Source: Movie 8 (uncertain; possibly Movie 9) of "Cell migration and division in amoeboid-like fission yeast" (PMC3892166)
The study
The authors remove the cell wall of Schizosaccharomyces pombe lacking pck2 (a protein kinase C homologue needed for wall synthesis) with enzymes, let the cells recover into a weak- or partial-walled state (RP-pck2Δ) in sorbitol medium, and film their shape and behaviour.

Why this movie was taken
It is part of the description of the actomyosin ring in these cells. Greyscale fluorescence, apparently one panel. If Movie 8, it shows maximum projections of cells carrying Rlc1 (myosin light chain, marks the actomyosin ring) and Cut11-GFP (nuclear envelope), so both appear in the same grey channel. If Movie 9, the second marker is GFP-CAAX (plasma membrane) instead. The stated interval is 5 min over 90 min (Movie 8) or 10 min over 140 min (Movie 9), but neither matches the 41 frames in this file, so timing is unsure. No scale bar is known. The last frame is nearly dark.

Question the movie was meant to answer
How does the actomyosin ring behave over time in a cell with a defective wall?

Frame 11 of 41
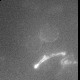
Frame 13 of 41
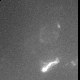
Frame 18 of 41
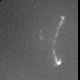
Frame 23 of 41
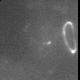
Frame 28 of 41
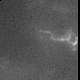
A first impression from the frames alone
One Rlc1 focus seems to survive the loss of the first ring and become the knot of the second. Followed frame by frame, the brightest end of the first ring (frames 9-13), the collapse clump (14-15), the foot of the new cable (17-18) and the knot on the second ring (19-27) lie on one smooth arc, with small and fairly similar steps and no visible jump. The notes treat the clump and the second ring's knot largely as separate episodes. If it is one object, the second ring is not built from nothing: it grows from a remnant of the first, which would act as a seed or a store of myosin. The later kinked cable and the node-to-clump link also have one end at a clump near where this focus ended up, although part of that structure leaves the field, so continuity is weaker after frame 27. A normal fission yeast ring disassembles as it finishes and releases its myosin, so inheritance of a remnant would be unusual. Seeding is inference; the continuous path is what the frames show, with frames 8, 16 and 24 not displayed.

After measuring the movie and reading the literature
Failed division ring's remnant meets the next ring
In one wall-damaged yeast cell, a bright myosin clump left by a collapsed division ring can be followed until it sits at one end of the next ring, but this was seen in only one of two complete cases on film, and whether the clump helps build the new ring is untested.

The tests that would settle cause - photoconversion or ablation of the clump, fast 3D imaging - cannot be run on this file, and the only other testable movie goes against the idea. What remains is one well-followed cell.

Fission yeast that cannot rebuild its wall often fails to divide: the actomyosin ring slides, collapses and may form again. Does the second ring use what is left of the first?

In this cell (1 of 1 complete transition) a bright Rlc1 focus is continuous in position. It is the brightest point in 18 of 18 frames from 10 to 27, with steps of 1.0-5.8 px, including the frames the first reader had not seen. Fig. S4A shows the same cell at 5-min intervals. By frames 16-17 a new strand is joined to the clump, and ring 2 then carries a knot there.

The first reader's account needs two corrections. In frame 9 both ring ends are equally bright, so the focus arises as ring 1 contracts. The knot is also not always distinct: the end ratio falls to 1.06 in frame 22.

Whether the clump builds the ring is open. The strand is first brightest about 2.2 um from the clump, but the stretch between is still well above noise (33 against 2.1), so separate origin is not proved. Ring signal outside the focus rises from 3784 to 8892 in frames 18-19 while the focus changes little. That speaks against a store being spent, but the total also jumps in frames 26-27, when the ring is failing, and the focus had lost about a third in frames 15-18 with some pixels saturated. I favour a persistent clump joined by a strand made partly elsewhere (about 50%) over seeding or supply (20%) or a site that gathers myosin anew (20%). Inheritance of molecules is untested.

Repetition is poor. Over the five fluorescence movies there are two complete clump-to-ring transitions, and one shows this. In Movie 9 the clump disperses or leaves before a line forms across the cell. In Movie 7 fragments fade without a new ring. The main movie has a second, edge-cropped case in frames 28-37 that gives a strand but no ring.

The paper reports reassembly in 15 of 38 cells and prints these frames; the passages I read do not mention the remnant. Clumps resolving into a ring during assembly are known, as are Rlc1-bearing bundles expelled from rings. Mishra et al. 2012 was not available to me. New here is only the continuity across two successive rings, in one cell.

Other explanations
(1) Clump seeds or supplies ring 2, about 20%. For: the foot of the strand is at the clump; focus falls 5280 to 3414 in frames 15-18, with saturation hiding some loss; dim signal bridges clump and strand in frame 15. Against: rest of structure also falls over those frames (5812 to 3784), and the later jump is not matched by focus loss, although that sum is noisy. Weakened, not excluded. (2) A cortical site or flow (for example toward a protrusion) that gathers myosin anew, about 20%. For: the paper says sliding always goes to the protrusion. Against: the focus moves about 7.6 um on an arc; but the cell may turn and no cell outline is visible in this movie, so it is not excluded. (3) Projection brightening of ring ends or identity swap between 5-min frames, about 10%. For: equal ends in frame 9, near equal in 22. Against: compact clump in frames 14-16 without a ring; the global maximum stays on track in 18 of 18 frames.

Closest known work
Nearest: PMC3892166 (opened, passages and Fig. S4A): same cell, collapse and reassembly reported; what is left is the untold continuity of the clump into the end of ring 2, n = 1. PMC11433389 (opened, passages): Myo2 clumps in ain1-null cells form during assembly and resolve into the same ring, and rings shed fragments; clump-to-ring is known, old-ring-to-next-ring is not described. PMC5077295 (opened, passages): contracting rings expel actin bundles carrying Rlc1; entry into a later ring not described. PMC5863765 (opened, passages): spheroplast rings slide and disassemble. PMC12132425 and PMC11449445 (opened, passages): rings slide, or collapse; reuse not described. PMC4425460 (opened, passages): ring assembly in two fission yeasts; no reuse. Mishra et al. 2012, cited by the source for sliding and reassembly in protoplasts, was not found by search or read; it may show the same.

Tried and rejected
Looked for a jump at frames 8, 16, 24: none. Claim that the focus is the brightest end in frame 9: rejected, ends equal. Supply of ring 2 by the clump: no matching loss in frames 18-19 at three thresholds, but the sum is unstable (frames 26-27), so supply is weakened and not excluded. Complete separation of the first strand from the clump: not shown, signal 33 against noise 2.1. Projection alone: explains part of the end brightness only. Component fractions in a check set aside because faint rings break at threshold. Brightest-point tracking in Movies 7 and 9 is limited by saturation and end switching, so they were judged mainly by eye. Not possible here: photoconversion, ablation, fast 3D imaging.

